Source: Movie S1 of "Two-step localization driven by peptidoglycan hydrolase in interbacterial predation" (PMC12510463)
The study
The authors pair a predatory bacterium, Lysobacter enzymogenes (Gram-negative, no flagella, moves with type IV pili), with a prey bacterium, Staphylococcus aureus (Gram-positive), and ask how the predator locates and kills its prey. They use co-cultures, mutants, gene expression, biochemistry and single-cell tracking.

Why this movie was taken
It belongs to the first description of the pair, at the level of whole communities rather than single cells. A community of each species is placed next to the other and filmed over time. The strains appear to be unmutated, but the caption gives only the file name. Images are greyscale transmitted light with no fluorescent marker; the straight vertical bands look like seams between stitched image tiles. It is a single panel with two round communities side by side. No label says which is L. enzymogenes and which is S. aureus. There are 25 frames; no clock or scale bar is visible in the frames supplied, and the frame interval and total duration are not stated in the text available.

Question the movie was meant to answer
How do the two neighbouring communities change over time, and does either change its extent or position relative to the other?

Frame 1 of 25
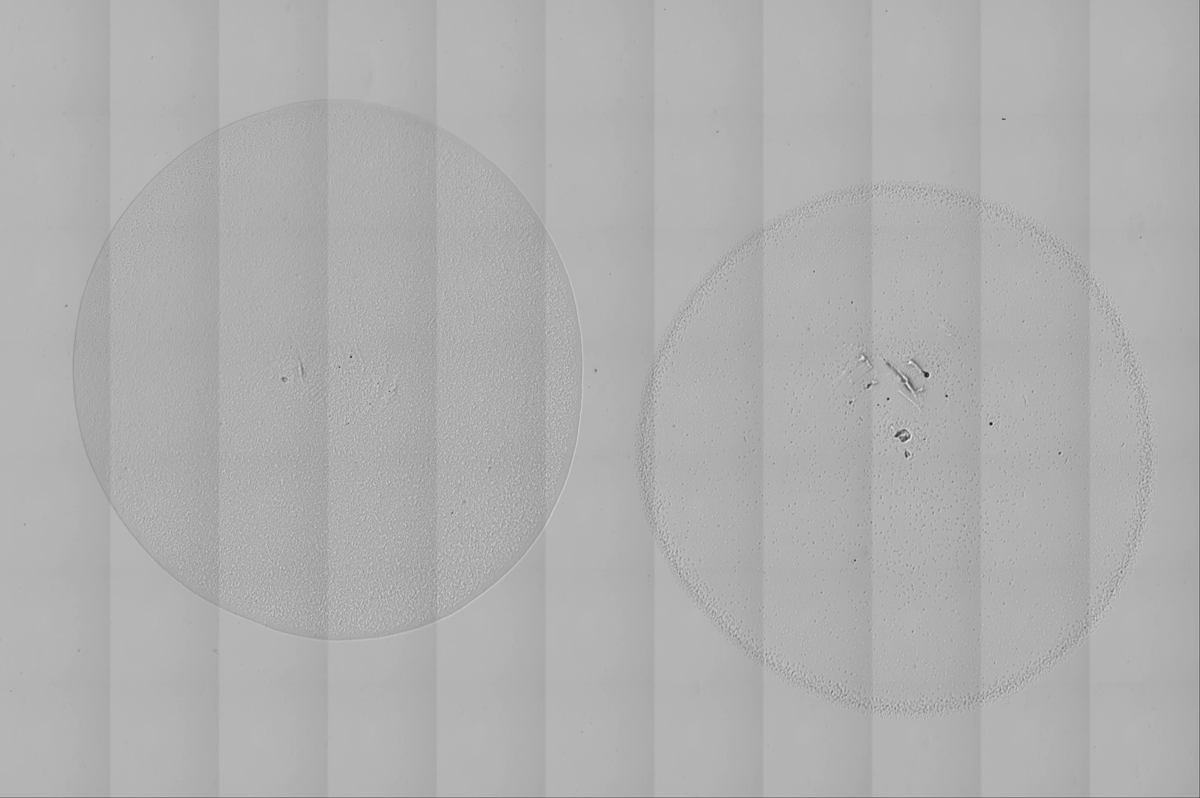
Two bacterial communities sit side by side on what is probably an agar surface, separated by a narrow strip with no visible growth. One should be the predator, *Lysobacter enzymogenes*, which lacks flagella and crawls by extending, attaching and retracting type IV pili. In other work, lysobacters kill with secreted lytic enzymes and antimicrobial compounds, and also by contact-dependent means. The other should be *Staphylococcus aureus*, a non-motile coccus that can advance only as dividing cells push outward or are passively carried. The pairing therefore asks whether one community crosses the gap, and what becomes of the other when it does.

At the start, neither community has invaded its neighbour, and both keep the round outline of a deposited drop. They differ in organisation: one is a nearly continuous, fine-grained layer with a sharp margin, while the other has scattered specks, probably cells or small clusters, inside a crowded rim. That rim probably formed as the drying drop carried cells to its edge, so it need not reflect growth or migration. The scratch-like marks near the centres are probably agar damage from spotting. The scattered clusters would suit staphylococci, making the continuous layer *Lysobacter*, but texture alone cannot settle this; active spreading would be stronger evidence.

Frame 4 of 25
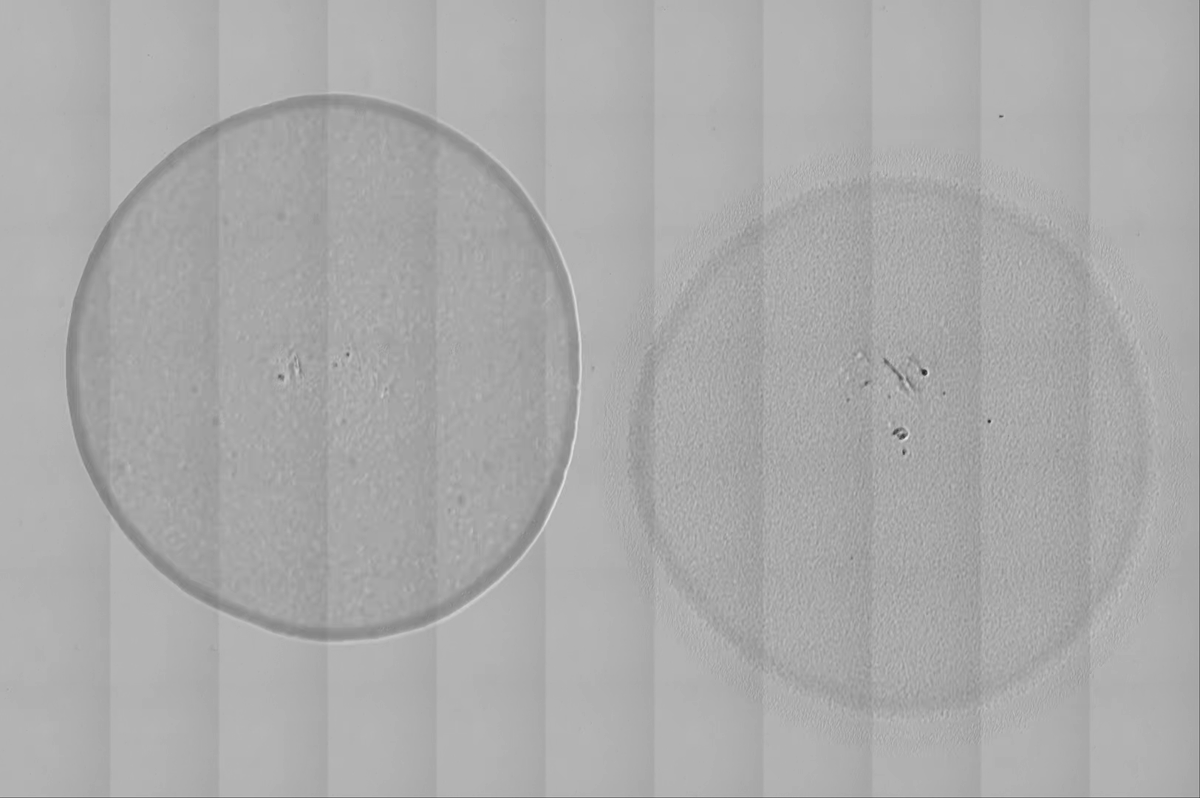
Both communities are growing, but only one is sending cells past its original edge, which reverses my tentative assignment: the initially sparse community is more likely *L. enzymogenes* and the continuous one *S. aureus*. The sparse community fills in as its cells multiply and gains a coarse rim by frame 2. A faint, grainy fringe already lies outside that rim at frame 2, and by frame 4 it has moved out by about 14% of the community's radius on every side measured. A thin, loose fringe suits cells crawling out by type IV pili, which in other species pull groups of cells across moist surfaces. Its equal reach all round shows no attraction to prey, although only about a third of the gap is still bare.

The neighbour keeps a smooth, sharp boundary that creeps out by little more than 1% of its radius while its margin becomes a thick, dark band, as expected when non-motile cocci divide and pile up. The edge facing the predator does not advance at all, and the shortfall fades with distance from the nearest point. Inhibitors diffusing from the predator could restrain growth there, but so could competition for nutrients between neighbours.

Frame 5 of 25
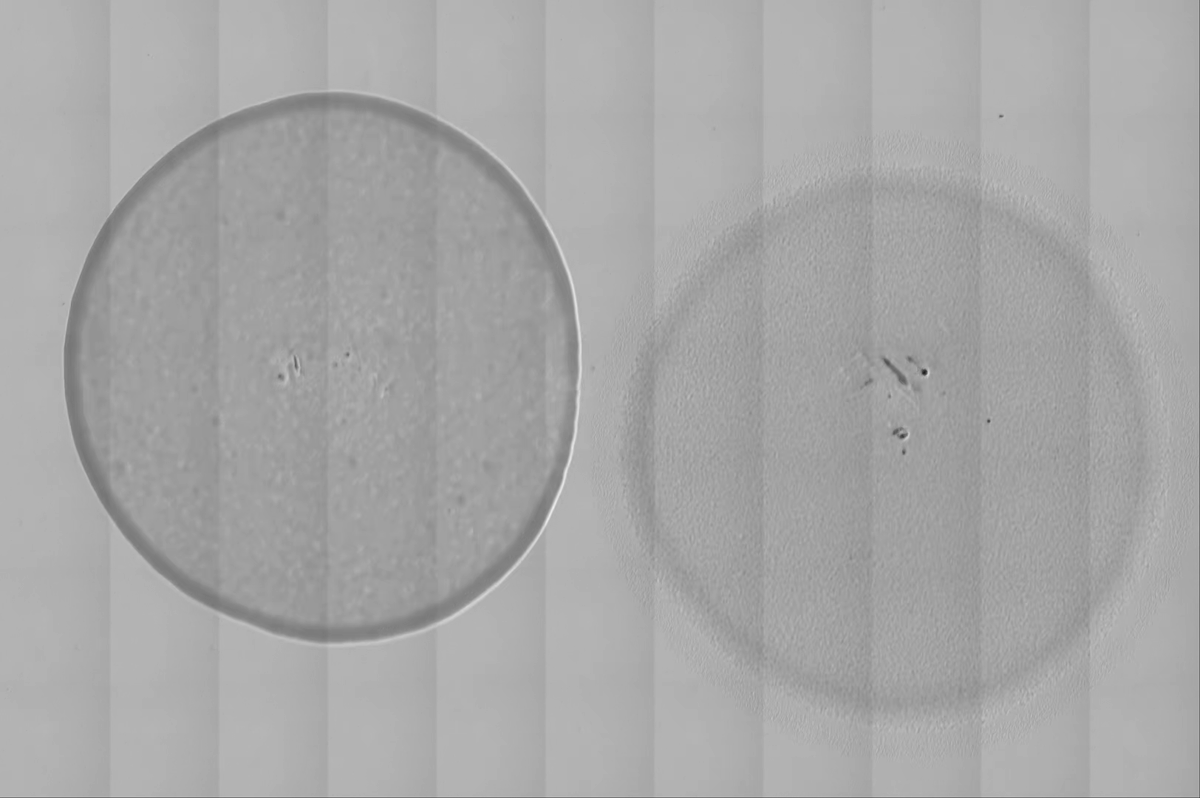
Both communities continue the growth patterns already set, and the gap is narrowing entirely from the probable *L. enzymogenes* side. Only a thin bare strip now separates its grainy fringe from the nearest prey edge, while the denser band behind widens and shifts slightly outward. Cells therefore seem to be filling in behind the front, through division, further crawling or both, so a sparse advance is becoming a populated margin. The fringe still surrounds the whole community, as expected of undirected spreading.

The probable *S. aureus* community thickens more than it spreads: its marginal band is broader and darker, probably because cocci stack at the edge, where they meet unused nutrients. The side facing the predator is still continuous, with no break, but its outline has not moved outward and its margin darkens less than elsewhere. Growth there is thus restrained before the fringe arrives. Diffusing enzymes or antimicrobials could do this without visible lysis, and so could depletion of shared nutrients.

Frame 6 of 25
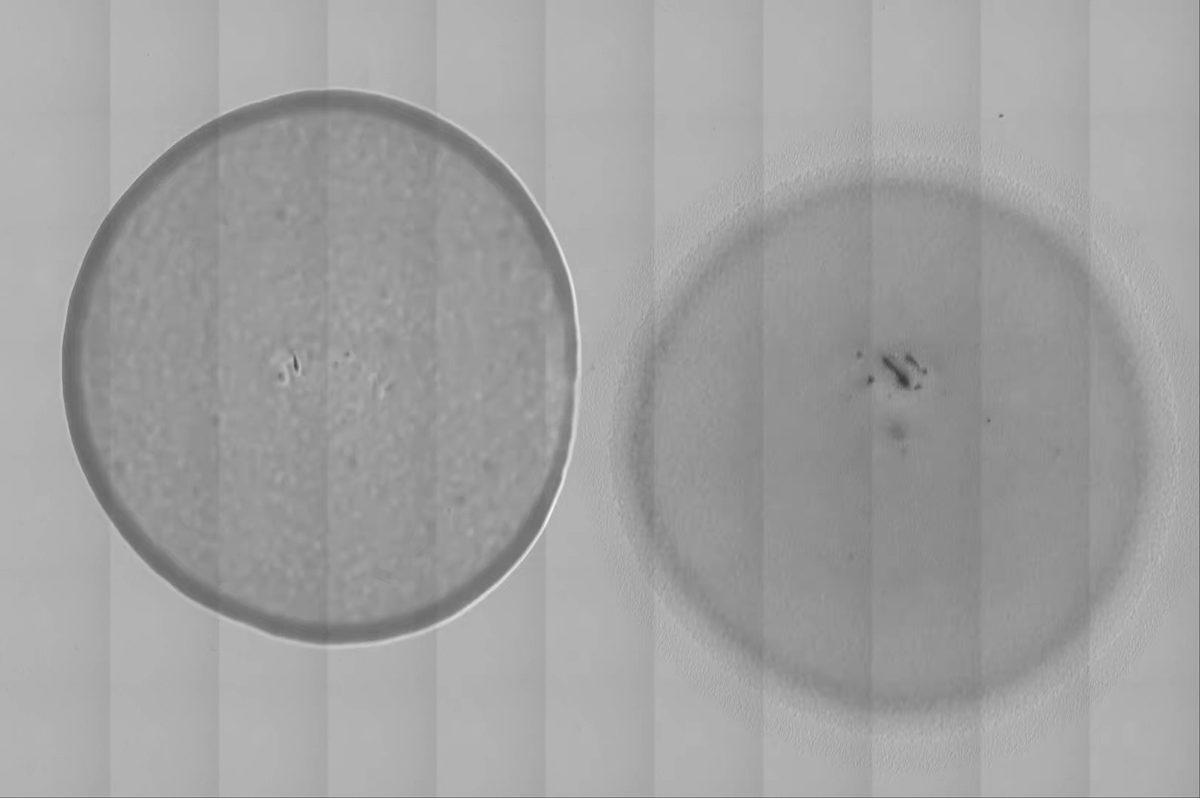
The scouting fringe of the probable *L. enzymogenes* community now reaches the prey: its grainy texture fills what remains of the gap at the nearest point. The prey's facing margin weakens in the same frame. It opens a small pale break and its outline starts to draw back, while the margin elsewhere keeps thickening and creeping outward. First contact and first damage therefore coincide at this time resolution, so killing by touching cells and killing by secreted factors are both possible. The cocci's earlier failure to expand on this side still fits something acting across the gap.

Behind the fringe, the predator's interior turns from grainy to smoother and darker, as expected if dividing cells close the last spaces and stack into a continuous layer that scatters more light. The spotting marks also blur, perhaps as cells grow over them. A local focus shift could add to this, but the fringe stays grainy, so a field-wide loss of focus is unlikely. The fringe has widened all round, consistent with continued pilus-driven crawling, and the advance toward the prey does not look favoured over other directions.

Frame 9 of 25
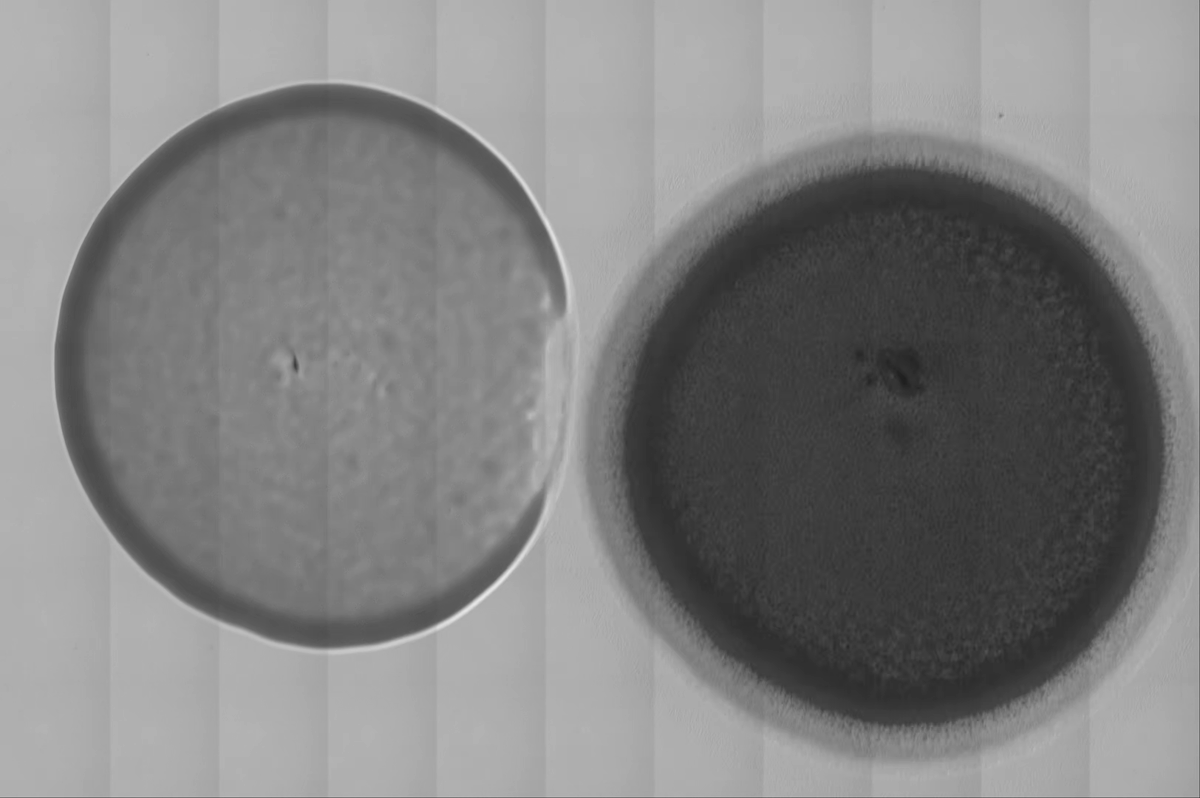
The probable *S. aureus* community is now breaking down where it faces the predator. The pale break that opened as the scouting fringe arrived has become a ragged notch, which lengthens along the edge through frame 9 and leaves a faint film out to the former outline. That suggests cocci are lysing in place, leaving debris. Elsewhere the margin stays thick and creeps outward, so the loss is local rather than general starvation. Scouts already lie against this edge, so they could kill by touch or by releasing lytic enzymes and antimicrobials at close range; factors diffusing from the main community could add to this.

The probable *L. enzymogenes* community darkens steeply while the surrounding agar does not, probably as cells stack into a thick layer, perhaps with pigment. From frame 7 a second, smoother sheet advances behind the grainy fringe, with a denser, spiky margin following it. By frame 9 this sheet nearly touches the damaged edge. It spreads at much the same rate all round, so attraction is still not evident.

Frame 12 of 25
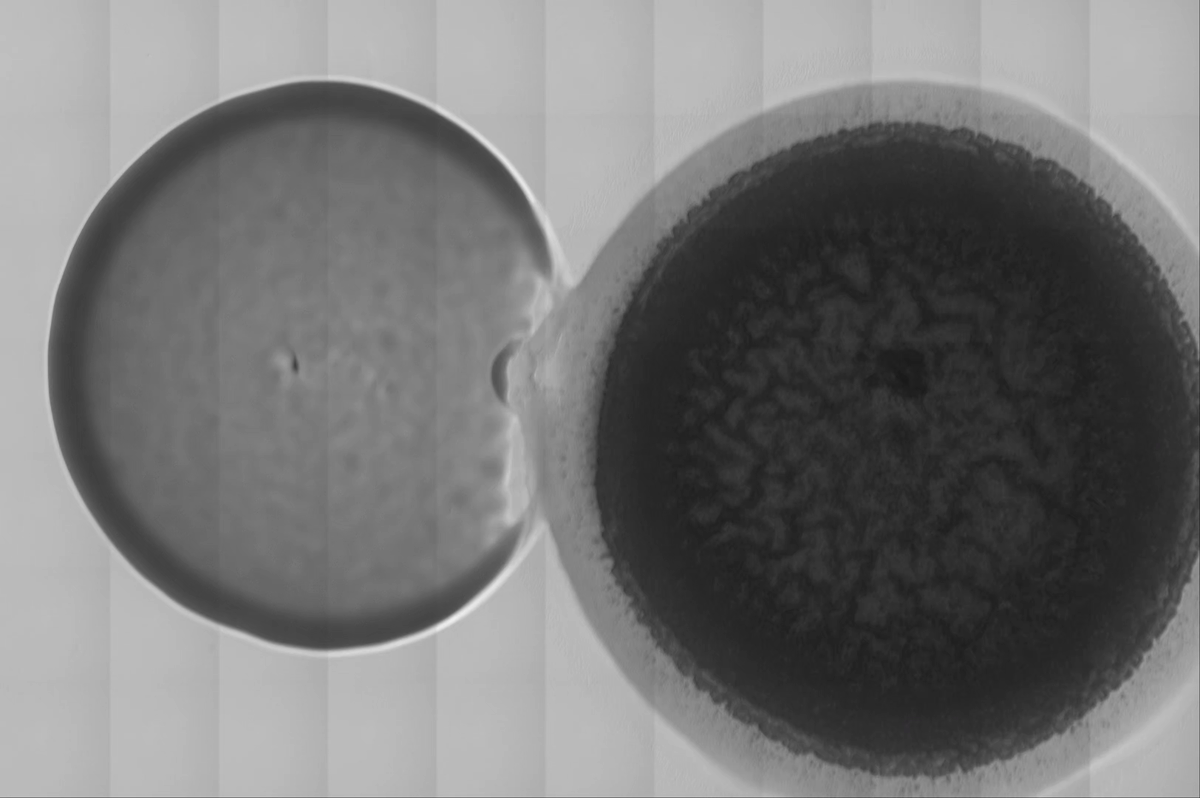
The probable *L. enzymogenes* community has now joined the prey with its thicker sheet and is moving onto ground the cocci held. The sheet touches the damaged edge at frame 10, following the sparse fringe that got there first, then fuses with it and flares along both sides of the notch. Crawling cells may be entering the lysed zone, but a shared liquid film could also draw the sheet in by capillarity. Its front advances only a little less on the prey-free sides, so the flare does not demonstrate attraction.

The prey's pale zone deepens and lengthens while its other margins stay thick and still creep outward, fitting continued local lysis. A smooth dark crescent appears at the notch in frame 11 and enlarges; it could be a pocket of fluid released by lysis or a mound of cells.

The predator's dense body also expands and its edge becomes lobed. Folds arise in a ring behind the margin, then spread inward and coarsen, probably because a cohesive, growing layer buckles under compression. They form all round, so prey contact is unlikely to be their trigger.

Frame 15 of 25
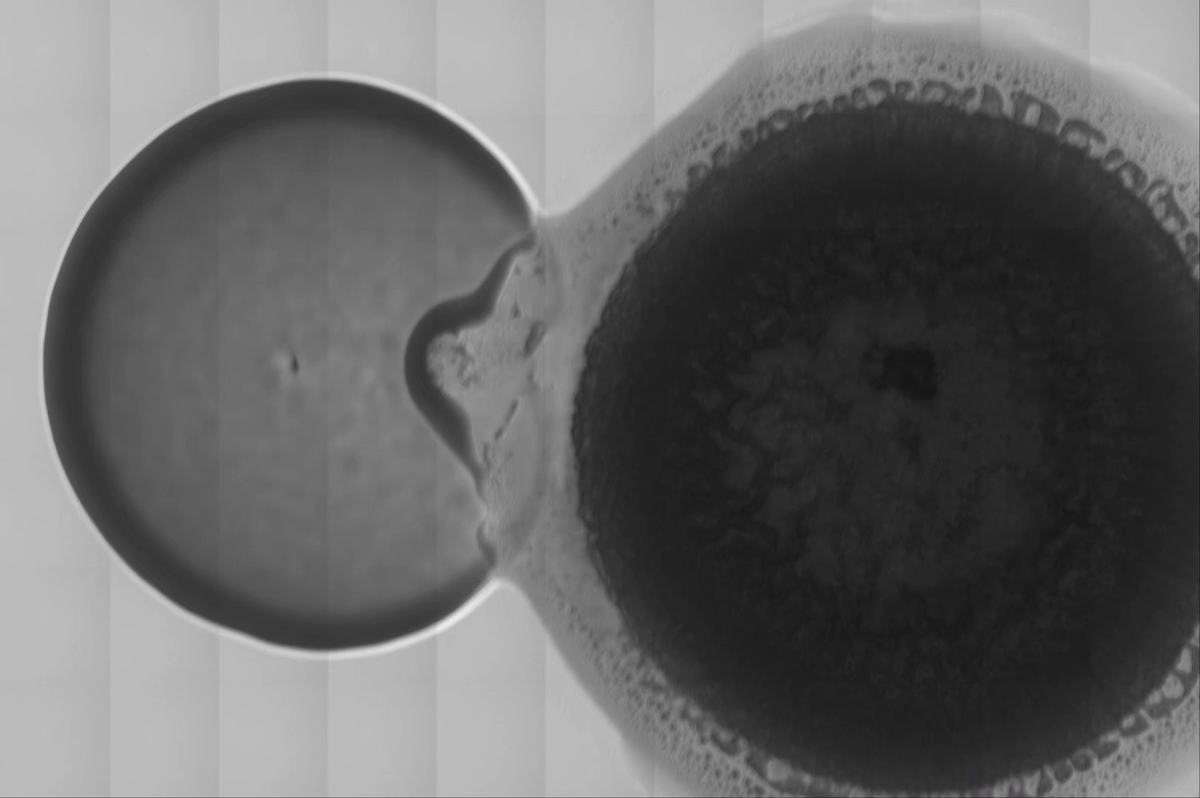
The prey is now being cleared from the contact side inward. The dark crescent lengthens each frame into an indented, steep front that lies about 30% of the way across the prey community by frame 15. It replaces much of the pale, frayed zone, suggesting that the cocci are weakened first and then removed. The front resembles the prey's intact margin, so it is probably the new edge of the surviving layer, perhaps with predators gathered there; this weakens my fluid-pocket or mound reading. Behind it lies a thin layer with dark fragments, probably debris, predator clusters or both. The far margin stays intact, so killing remains local.

The *L. enzymogenes* sheet also spreads irregularly across prey-free agar, though not as far as the clearing front moves, while its dense body expands about equally both ways. Faster movement into the prey could reflect feeding, softened ground or factors diffusing ahead, so attraction is still undemonstrated. On prey-free sides, the predator's margin opens into looped strands, possibly cohesive rafts crawling out; the prey-facing edge stays smoother. The central folds fade, perhaps as growth fills them in.

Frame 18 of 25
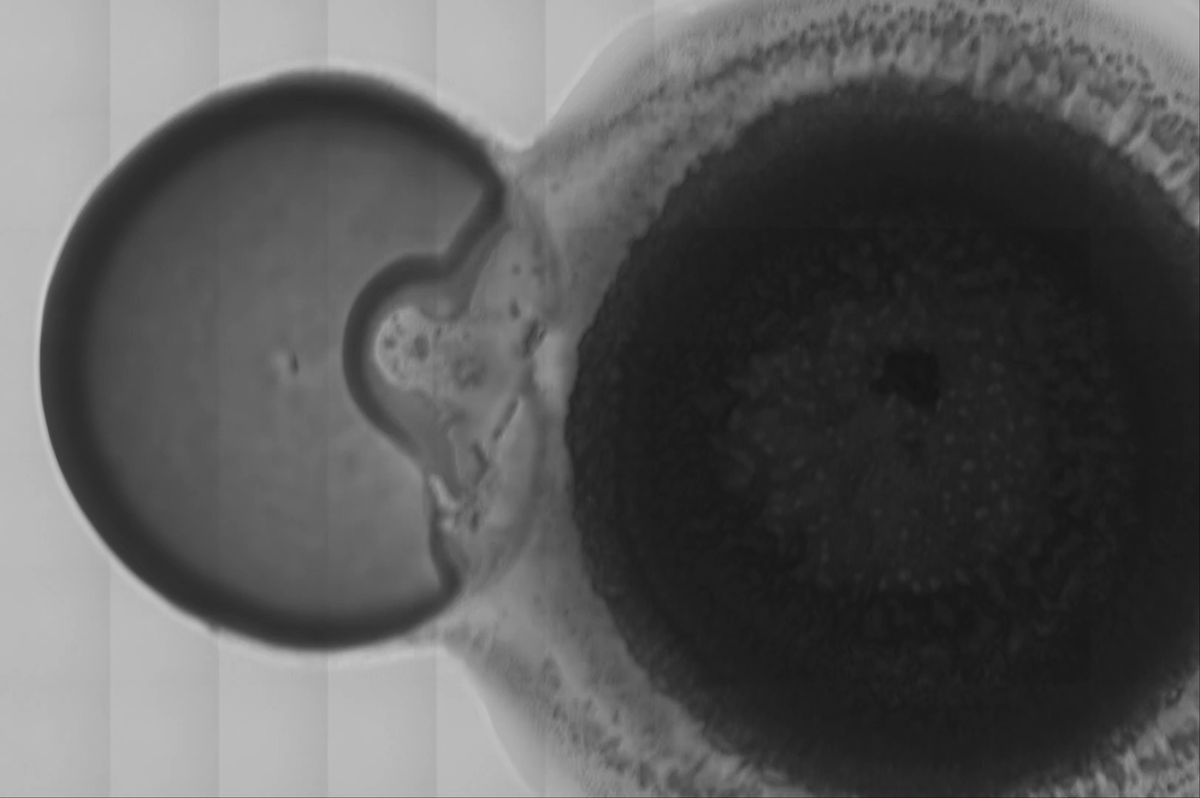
The *S. aureus* community is still being cleared from the contact side, but the attack is broadening more than deepening. At its deepest point, the clearing front slows from about 5% to between 3% and 4% of the prey's width per frame, and by frame 18 lies about two-fifths of the way across. Both shoulders of the notch retreat, and a steep, dark edge now borders almost the whole wound. Deep prey may be harder to reach, or lytic products may be diluted or exhausted.

A smooth, intermediate-density shelf widens behind this edge, suggesting stepwise thinning, with either partly lysed prey or incoming predators forming the shelf. Dark islands persist in the cleared pocket, so removal is incomplete.

The *L. enzymogenes* sheet also creeps around both outer flanks of the prey, increasing contact, although it spreads over prey-free agar too. At frame 17 the prey's crisp outer outline blurs along one flank and gains a thin pale film, either fluid or cells. The predator's looped strands give way to radial streaks and a speckled mesh, while its dense body expands only slightly. The prey's far margin remains thick and still edges outward, so killing is local.

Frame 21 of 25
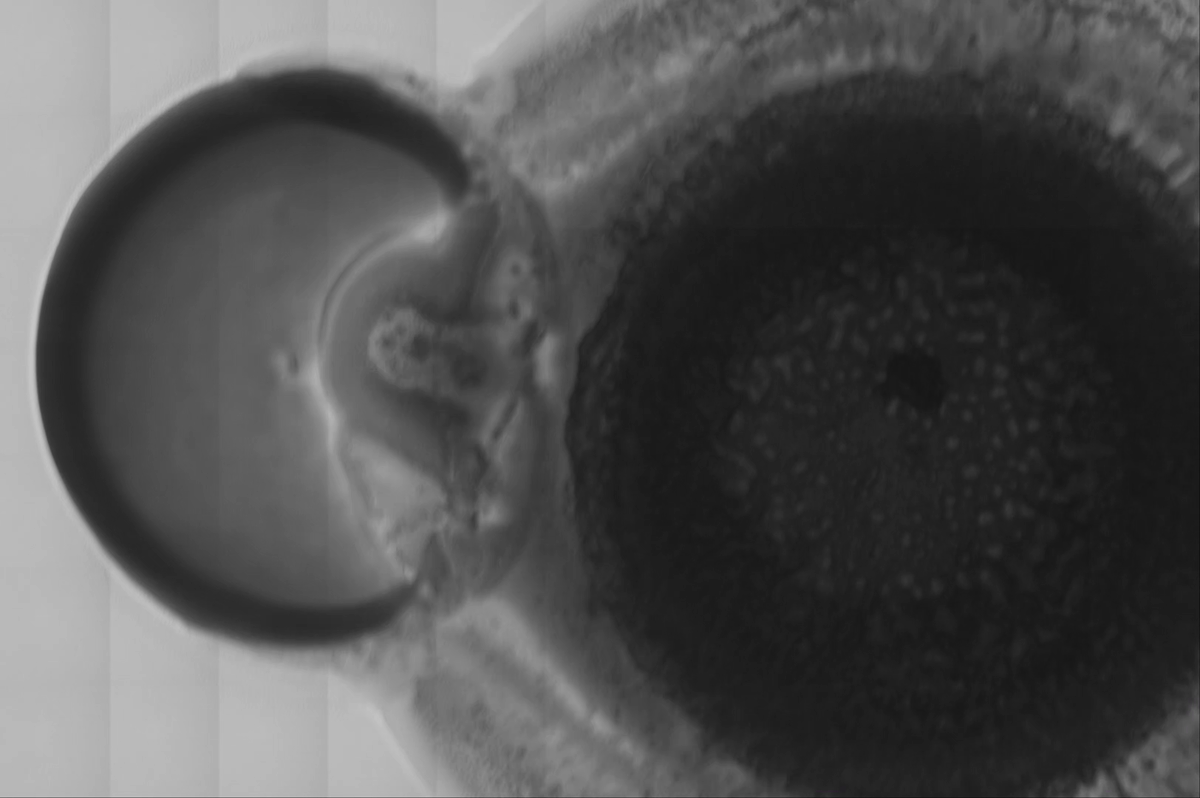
The *S. aureus* layer is still losing ground, and its wound is opening into one broad, smooth bay as both shoulders retreat faster than the deepest point. That point now lies about halfway across, close to the spotting marks near the prey's centre.

The steep dark edge around the wound fades first along one flank, then at the opposite corner, and by frame 21 is mostly a bright line with a thin dark trace. The shelf behind it widens and darkens. The height step between them has therefore probably flattened, because eroding prey tapers, *L. enzymogenes* builds up behind it, or both. Loss of this edge does not mean killing has stopped.

A faint, grainy fringe, like the one that first crossed the gap, appears from frame 19 on the agar hugging the prey's outer flank. By frame 21 it runs well ahead of the *L. enzymogenes* sheet, and bare agar beside the sheet shows little of it. This is the first hint that scouting cells follow the prey, although a liquid film along the prey's edge could guide them. Where the sheet has arrived, the prey's outer boundary looks ragged, possibly early attack. The sheet also advances over bare agar. The predator's dense body barely expands, while pale central spots multiply, perhaps small gaps or folds. The prey's far margin stays thick.

